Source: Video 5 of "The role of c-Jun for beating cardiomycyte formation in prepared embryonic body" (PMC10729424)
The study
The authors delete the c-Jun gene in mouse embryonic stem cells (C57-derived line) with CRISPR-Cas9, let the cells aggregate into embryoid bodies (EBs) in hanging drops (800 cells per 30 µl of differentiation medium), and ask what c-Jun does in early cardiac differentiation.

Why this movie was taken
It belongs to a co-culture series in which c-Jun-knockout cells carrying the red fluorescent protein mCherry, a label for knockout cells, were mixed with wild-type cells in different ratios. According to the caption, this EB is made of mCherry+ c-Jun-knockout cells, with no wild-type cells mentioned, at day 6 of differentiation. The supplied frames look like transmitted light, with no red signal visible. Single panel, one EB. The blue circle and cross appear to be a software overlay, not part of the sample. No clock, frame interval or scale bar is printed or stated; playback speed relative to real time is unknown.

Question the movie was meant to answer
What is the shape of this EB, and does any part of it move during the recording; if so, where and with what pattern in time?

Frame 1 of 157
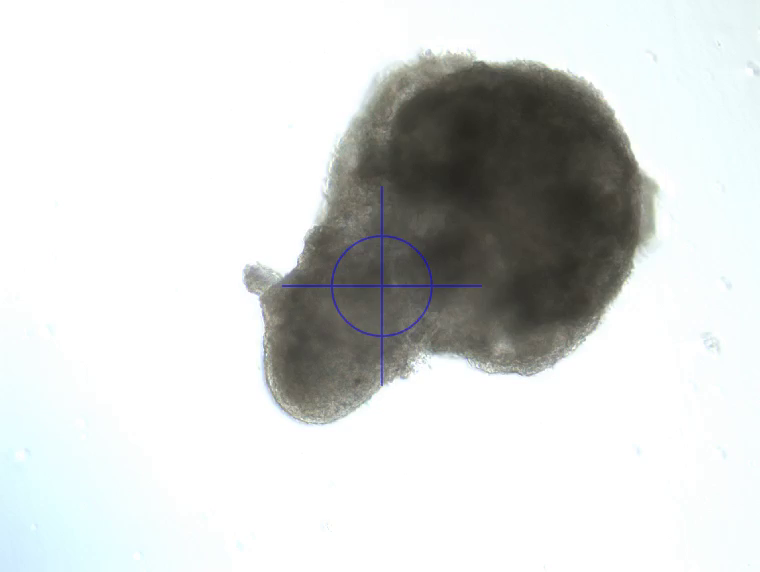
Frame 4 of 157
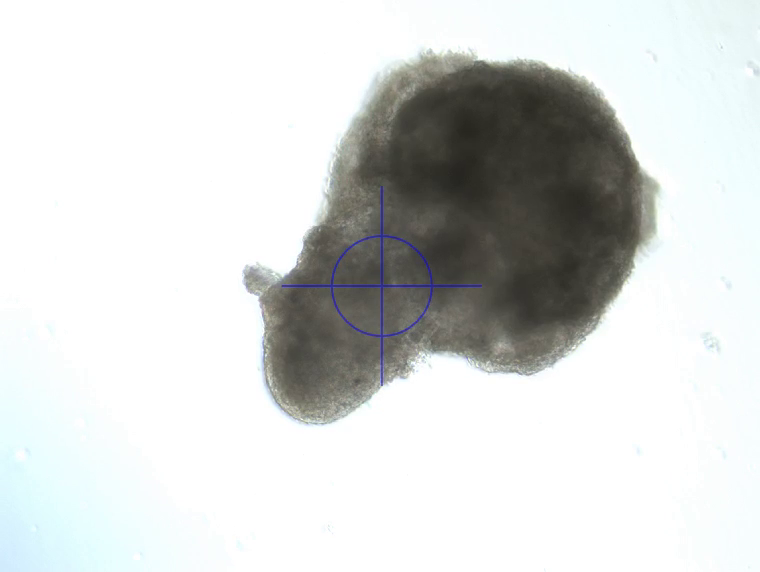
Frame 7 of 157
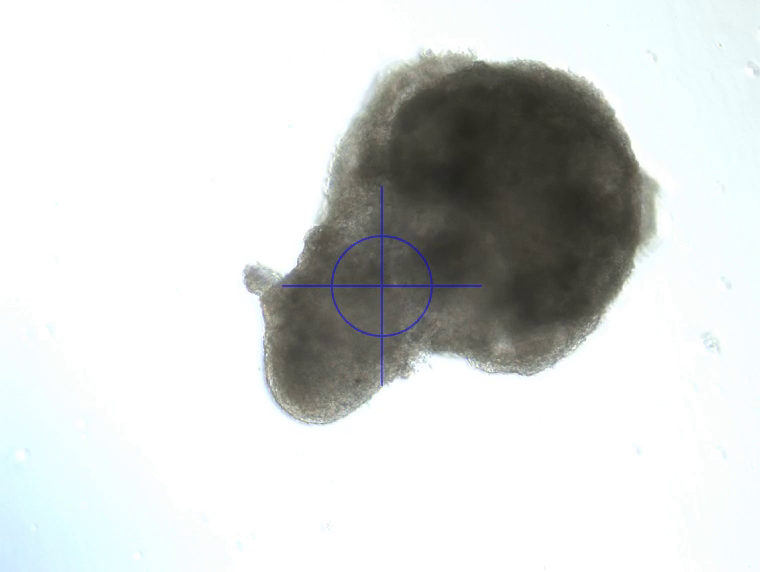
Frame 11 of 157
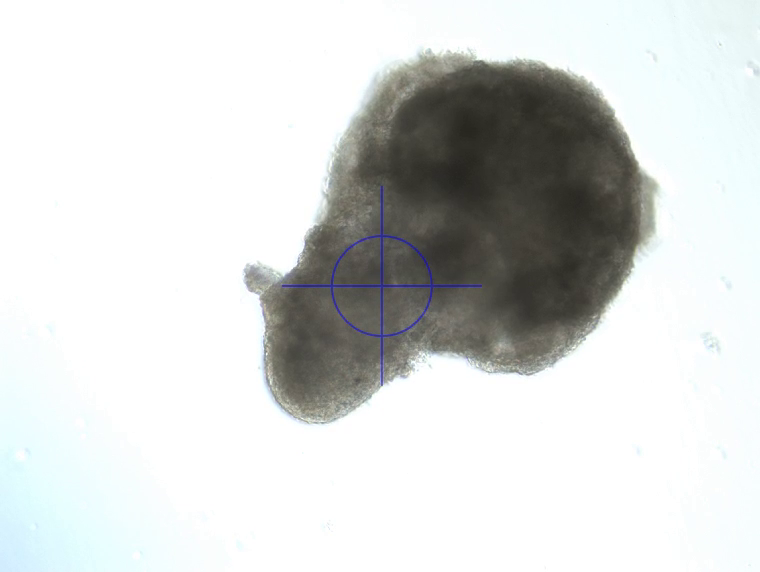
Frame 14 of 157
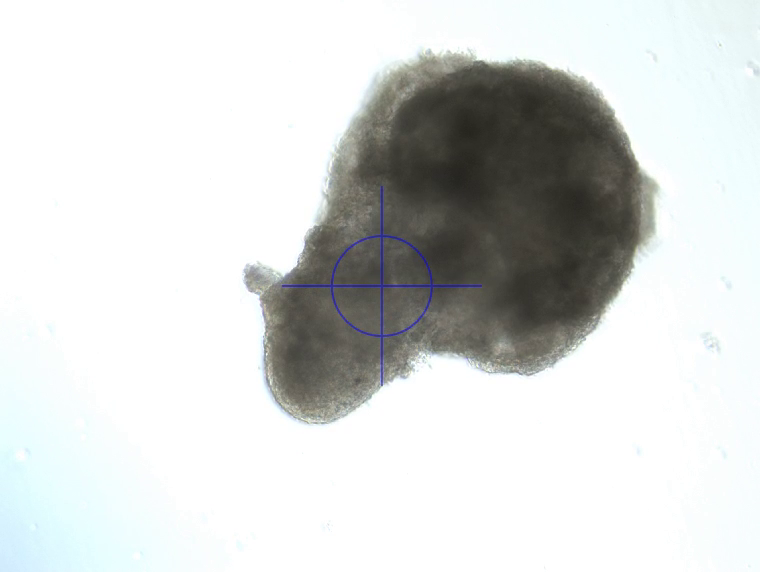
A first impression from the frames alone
Very regular, full-length beating in tissue described as c-Jun-knockout at day 6. Seen (measured in the notes): thirteen shape cycles peak near frames 5, 17, 29, 42, 55, 67, 80, 93, 106, 118, 131, 144 and 157. Every interval is 12 or 13 frames, amplitude is steady, and no beat is missed or extra. The kymograph across the far upper rim shows weak bands at a similar spacing, so distant tissue is moved too. The interval spread is no larger than frame rounding, so true jitter may be smaller still. Known: young cardiomyocytes pace themselves, and beating in mouse embryoid bodies usually starts around days 6 to 7. Inference: one dominant pacemaker or a well-coupled group is already working without c-Jun. The movie cannot show whether the loss advances or strengthens beating.

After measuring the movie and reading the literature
Knockout cell clump beats steadily, like its siblings
One day-6 ball of mouse stem cells lacking c-Jun beats very steadily (12 of 12 complete beats on time), narrowing at its waist as it lengthens, but the source paper already reports rhythmic beating of such balls, and nothing here ties the steadiness to the missing gene.

The aggregate in this movie is a large dark sphere joined by a waist to a smaller lobe, and it beats. All 12 complete beats arrive on time, 12.7 frames apart with a scatter of about 0.2 frame, and a 13th is cut off by the end. The first reader's counts hold, and so does the guess that true jitter lies below frame rounding.

What could not be tested should come first. No drug, calcium or troponin image exists for this aggregate, the movie has no clock, and no beating wild-type aggregate was filmed. Cell type, pacemaker site, rate and any effect of the gene on regularity are therefore open.

The beat is a change of shape. In 11 of 11 measurable beats the waist narrows while the aggregate lengthens by about 1.4 pixels, quickly out and slowly back. Six sections across the waist and near part of the large lobe agree at three thresholds, and five length lines agree. It is not an even squeeze: the lower-right side does most of the moving in, and sections beside the side nub gave mixed answers. Distant tissue is moved with the beat, as the first reader proposed. Debris is still to about 0.01 pixel at the beat period, where an injected 0.1 pixel was recovered, so vibration is excluded. Irregular jolts at frames 150-155 look like jostling.

The other movies put this in proportion. Three of three other knockout-containing aggregates beat without a miss. The 9/1 mixture is slightly steadier (variation 1.2 % against 1.4-1.7 %), while another pure knockout is less steady (4.0 %), so regularity is not a mark of lost c-Jun. The single wild-type aggregate shows no rhythm, though motion of 0.2 pixel peak to peak would have been missed. The shape of the beat differs too: of the other three, one lengthens, one shortens and one bends.

The best account is coupled cardiomyocytes near the waist of this aggregate. Their cardiac nature is inferred from markers the paper measured on siblings. One dominant or well-coupled source fits the common period but was not located.

The source paper already states that day-6 knockout aggregates beat rhythmically, plots about 70 % beating against none in wild type, and cites this movie. It gives no day-6 rate, interval spread or beat shape. Human c-JUN knockout cells were reported to make more, seemingly more active, cardiomyocytes, and interval variability from video is a standard measure. What is left is one aggregate's outline change, probably a matter of where heart tissue happened to form.

Verdict: real, well measured, ordinary, and in substance already reported.

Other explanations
1. Stage or pump vibration: against it, debris still in 2/2 patches with a working positive control, and shape changes in 11/11 beats. Likelihood <0.01.
2. Fluid rocking or rotation of a loose EB: explains the jolts at 150-155. Rotation is about 0.1 deg per beat and could add to the uneven left-right edge motion, but cannot give narrowing and lengthening together at many sections. As sole cause 0.02.
3. Looped or duplicated frames: no duplicate consecutive frames, a slow drift and 0.2-frame timing scatter argue against it. Likelihood 0.01.
4. Non-cardiac contraction: not tested in this EB; markers on siblings argue against it. Likelihood 0.03.
5. Loss of c-Jun gives unusual regularity: CVs of 1.4-1.7 and 4.0 % in two pure knockout EBs straddle nothing that separates them from mosaics at 1.2 and 4.8 %, and no wild-type beat exists to compare. Likelihood <0.05.

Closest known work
PMC10729424 (source, opened): nearest. Same EB series, rhythmic day-6 beating reported. Left as new: only the interval spread and outline change in this one EB.
PMC10442936 (opened): human c-JUN knockout ES cells give more TNNT2+ cells (about 95 % against 74 %) and seemingly stronger spontaneous contractions; different species and protocol, no rhythm statistics in the passages read.
PMC11760979 (opened): c-JUN limits mesoderm in human cells; no beating in the passages read.
PMC8178324 (opened): CV of interbeat intervals from video of cardiomyocyte clusters; same kind of measure, no c-Jun.
PMC8633008 (opened): video measures of beating mouse EBs at day 18; no c-Jun.

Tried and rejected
- Symmetric ring squeeze of the neck: narrowed after a check, because inward motion is mainly on the lower-right side.
- Dense strain maps: split-half correlation 0.99 in the main movie, but patchy in dark tissue and poor in other2 and other3 (0.23-0.83); not used as proof of place.
- Mosaic ratio against tempo: 7/3 slowest, but one EB per condition and unknown frame rates; no claim.
- Spread of the beat along the EB: offsets of 1-2 frames are at the sampling limit and mixed with passive motion; no claim.
- Beats per minute: no clock.

